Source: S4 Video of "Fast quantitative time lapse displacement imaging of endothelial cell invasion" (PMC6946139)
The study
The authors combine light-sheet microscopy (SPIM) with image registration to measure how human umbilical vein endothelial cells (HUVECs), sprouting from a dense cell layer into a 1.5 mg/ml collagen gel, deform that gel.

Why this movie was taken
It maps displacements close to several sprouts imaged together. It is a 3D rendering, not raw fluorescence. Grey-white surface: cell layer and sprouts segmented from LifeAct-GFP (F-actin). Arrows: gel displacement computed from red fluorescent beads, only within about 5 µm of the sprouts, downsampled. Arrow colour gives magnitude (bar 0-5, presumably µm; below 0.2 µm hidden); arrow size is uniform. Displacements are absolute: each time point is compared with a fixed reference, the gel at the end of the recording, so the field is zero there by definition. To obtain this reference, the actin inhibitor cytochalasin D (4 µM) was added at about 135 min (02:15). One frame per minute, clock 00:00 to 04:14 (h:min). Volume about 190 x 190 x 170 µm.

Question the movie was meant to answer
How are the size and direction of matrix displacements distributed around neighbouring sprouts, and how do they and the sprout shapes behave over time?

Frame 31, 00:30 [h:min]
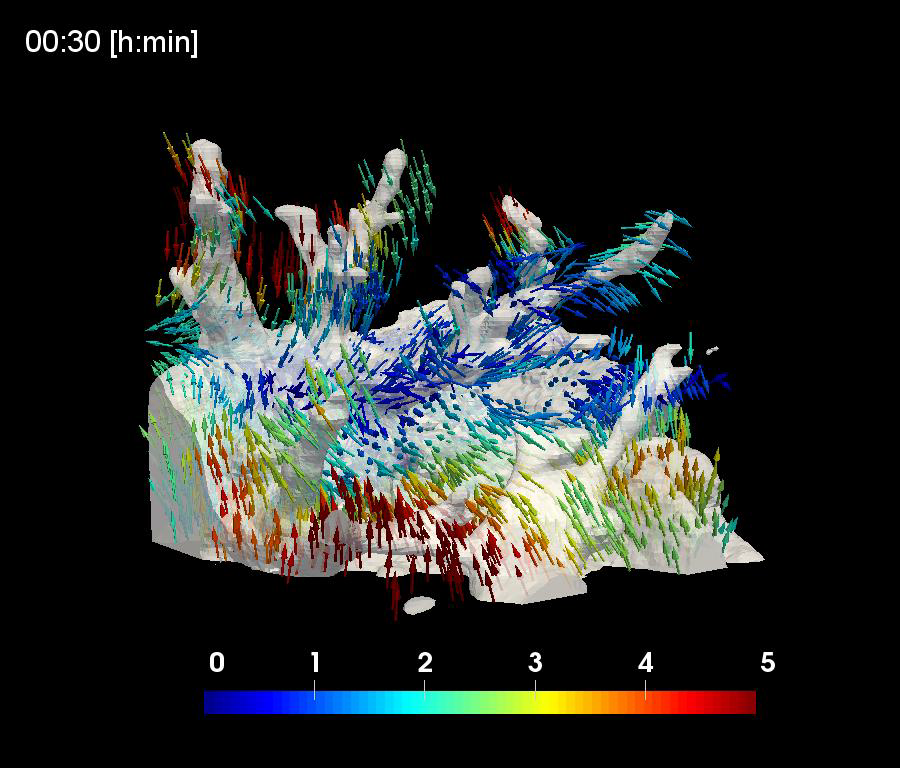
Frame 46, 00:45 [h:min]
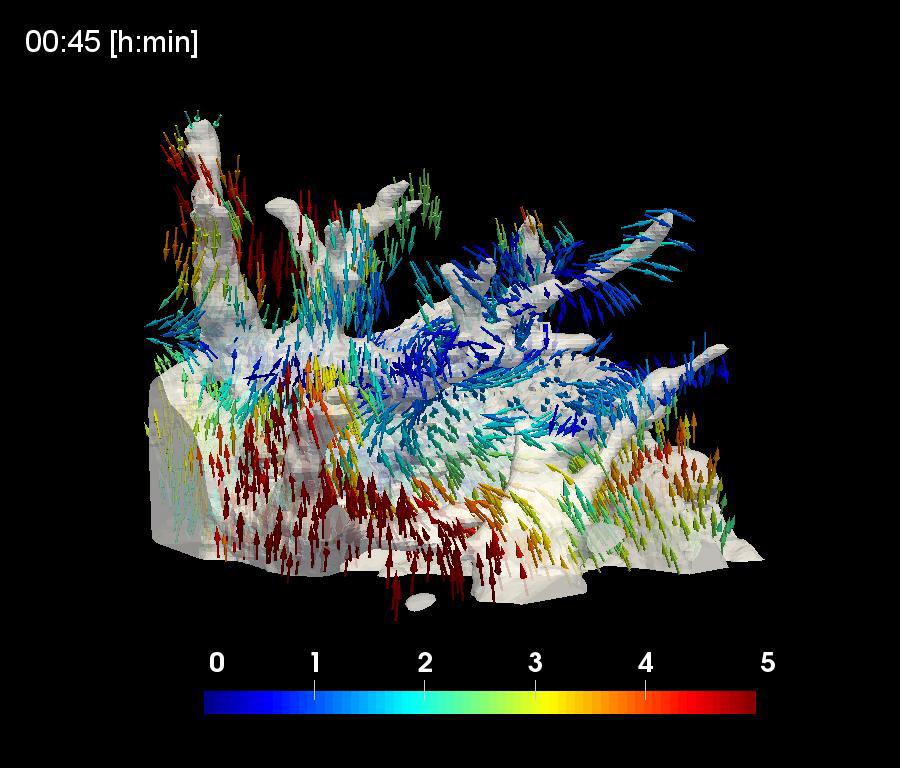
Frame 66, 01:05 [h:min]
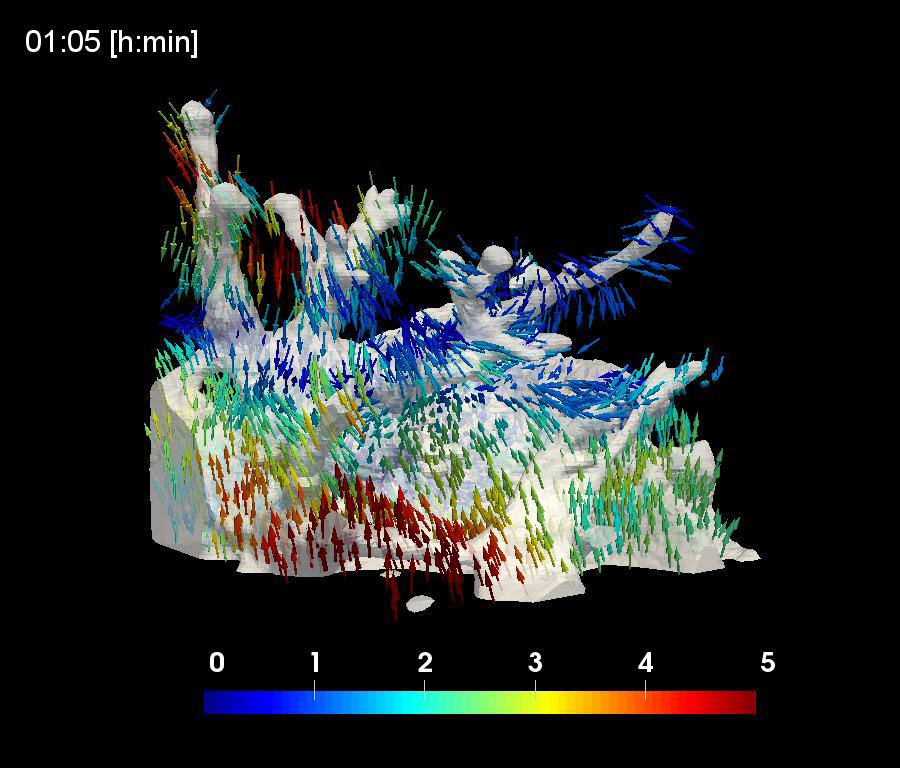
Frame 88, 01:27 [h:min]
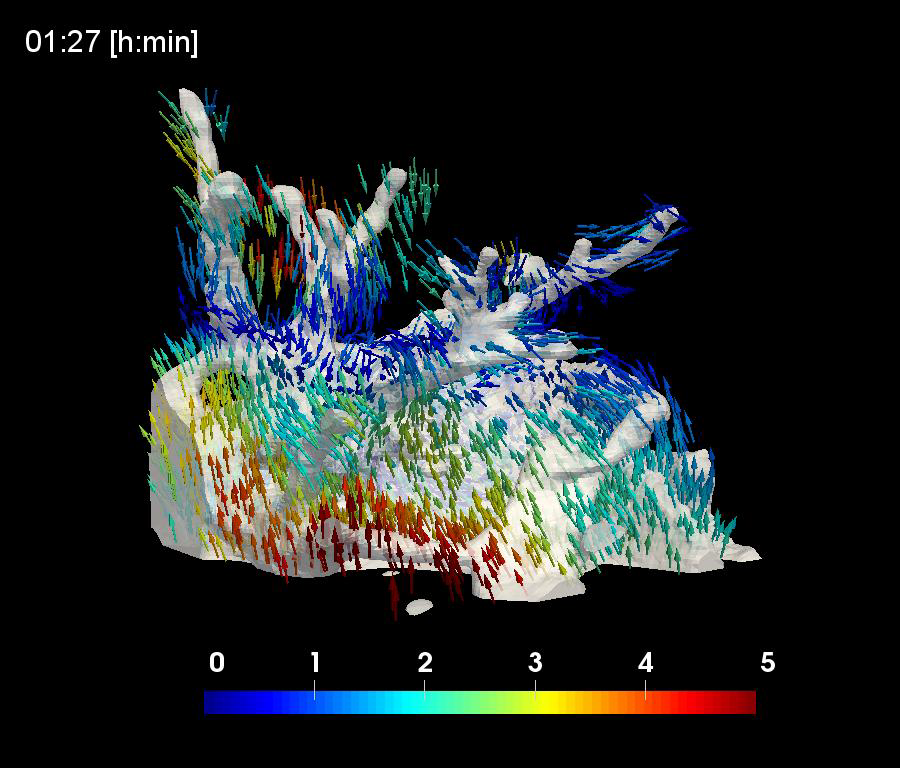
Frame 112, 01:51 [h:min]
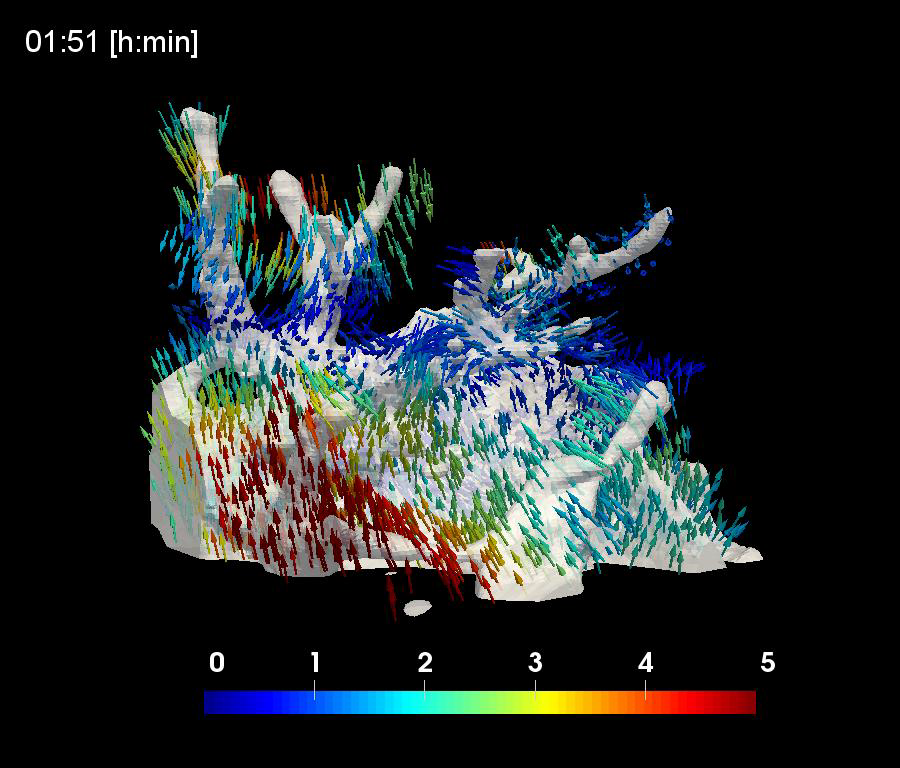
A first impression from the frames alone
Local gel displacement peaks before a protrusion collapses or loses grip: possible load-and-fail cycle. Seen: gel at the far upright sprout's tip reaches about 4-5 µm toward the layer (about 00:21-00:36), and the sprout collapses to a stub by 00:52. Displacement at the opposite-end sprout rises to about 2-2.5 µm near 01:08, and that sprout is a blunt club by about 01:16. The short process peaks near 5 µm at 01:56-01:59, then drops to about 2.5-3 µm. Inference: each protrusion may load its adhesions until they slip, so a local displacement peak could predict retraction. Three cases picked by eye are few, and the gap between peak and loss ranges from minutes to about half an hour.

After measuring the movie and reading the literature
No sign gel-pull peaks foretell sprout retraction
In one culture of vessel sprouts, of 13 peaks in how far a tip had displaced the gel, 5 were followed by shortening, 5 by growth and 3 by neither, so a peak did not foretell retraction, although at two or three tips the gel did spring back after being pulled.

What could not be tested comes first: no adhesion marker or force exists in these data, the S7 movie was opened but not measured, and the rate of change of displacement was not compared with tip speed. Causes below are inference.

Endothelial sprouts pull the collagen ahead of them toward their base. The first reader saw three protrusions where this displacement rose and fell, and proposed that a peak warns of retraction because adhesions load until they slip.

The rise and fall is there in 3 of 3. The far upright tip exceeds 4 µm around 00:24-00:34, the opposite-end tip goes from 0.5 to 2.3 µm at 01:06-01:08, and the short process peaks at 3.5-4.5 µm around 01:55-02:00. Clear retraction follows in two; the short process barely changes length, and may be the remnant of the first.

The order fits a warning signal in only one. The opposite-end sprout had already lost 15 µm when its peak came. The far upright tip lost 10 µm at low displacement, peaked, and then lost 15 µm more. Part of its rise falls on a field-wide jump at 00:15, and part of its fall is the tip leaving strained gel, which stayed loaded until 00:48.

Across seven tips, 13 peaks were followed by shortening in 5, growth in 5 and neither in 3. Higher displacement did not predict later shortening: three tips lean that way, four the other, and the pooled correlation is slightly positive. The far upright sprout does fit individually, so the test is not blind, but seven tips of one culture cannot exclude load-and-fail in some.

The likeliest account, at about even odds, is that protrusions drag the gel as they contract. The paper concludes this for its 4-second recording. In this recording it fits two of three clearly retracting tips, but displacement level and same-minute tip speed are not correlated overall, and the first retraction of the far upright sprout runs against it. My S9 bead tracks show gel moving toward the base in 2 of 2 protrusions, though ahead of one it never passes its starting point, so recovery from an earlier push is possible.

What is left is gel springing back by 1-2 µm within 5-10 minutes at two tips here, and partly at 1 of 2 in S9, while the tip goes on shortening. Grip loss, relaxed contraction or collagen damage would look alike. The passages I read do not describe it, although the sprout (vi) peaks in Fig 2f and S8 Fig probably contain it.

Verdict: observation confirmed in part, prediction not supported, main relation already in the source paper.

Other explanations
1. Load-and-fail, a peak predicts retraction. For: A (raw r = -0.81 between displacement and tip change over the next 30 min, shift p 0.03; -0.76, p 0.06 after subtracting the regional mean); F and H are also negative at 30 min (raw -0.53, p 0.08; -0.19, p 0.37). C unloads abruptly after 01:59, and A's gel held load for about 15 min before recoil. Against: 4 of 7 tips are positive (B, D, E, G); the pooled mean for 10, 20, 30 min is +0.12, +0.11, +0.09 raw and +0.17, +0.14, +0.15 subtracted (p for negative 0.68-0.94); 5 of 13 peaks precede shortening and 5 of 13 growth. A's p is uncorrected for 7 tips. As a general rule about 0.1; for A alone about 0.35.

2. Sampling at a moving tip. For: A at 00:34-00:43, fixed gel still loaded at p90 4.0-5.0 µm. Against: fixed gel boxes for A, B and C do fall later. Shown in 1 of 3 cases; about 0.8 for that part of A.

3. Regional loading or the 00:15 jump. For: frame 16 is the largest jump; sprout (viii) changes strongly near 40 and 50 min. Against: A and B bursts are local in S6, and A's trend survives subtraction. Contributory, about 0.3.

4. Segmentation loss of thin tips. For: floating fragments near B. Against: displacement comes from beads. About 0.1 as main cause.

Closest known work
Nearest, opened: PMC6946139 (the source). Same: same recordings; retraction of 2 protrusions in S9 coupled to rising matrix displacement. Left as new: only the unremarked spontaneous gel recoil in S6, and the negative test of prediction.

PMC8942371 (passages read): traction, Rac1 and RhoA around protrusion-retraction events in single cells. Same: time-ordering of traction around retraction. Differs: single cells with biosensors.

PMC10605924 (passages read): cancer-spheroid protrusions pull collagen through integrin α2β1, extend and retract; severing releases a small amount of ECM tension. Differs: cancer cells, release by laser.

Search listing only, not opened: PMC4763258 (3D interactions of endothelial sprouts with matrix), PMC7345655 (OCM of sprouting endothelium), PMC10393167 (clutch model). Load-and-fail clutch behaviour is background knowledge, not checked in a paper here.

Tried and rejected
- Displacement as predictor of tip change over 10, 20, 30 min, with and without regional subtraction, against circular shifts: no pooled effect, 1 of 7 tips (A) individually fits.
- Limits: colour bands merged below 1 µm and above 4 µm because shading makes the end colours ambiguous, so E is clipped for most of the test; tip position is a 2D projection; D's tip reached the top of my analysis mask (so its growth is a minimum); B jumps with fragments; one culture.
- Contraction reading: same-minute correlation with displacement level is not negative as a rule, which goes against it. The rate-of-change test was not run.
- S6 gel boxes mix arrows at several depths; only time course is used. A and C boxes overlap.
- S9 beads: 98 of 127 tracks kept, 9 ahead of (i), 5 ahead of (ii), 29 distant beads for drift; 2D only.
- S7 opened, not measured.
- Literature searches for load-and-fail in collagen gave clutch models but no direct match for sprouts.

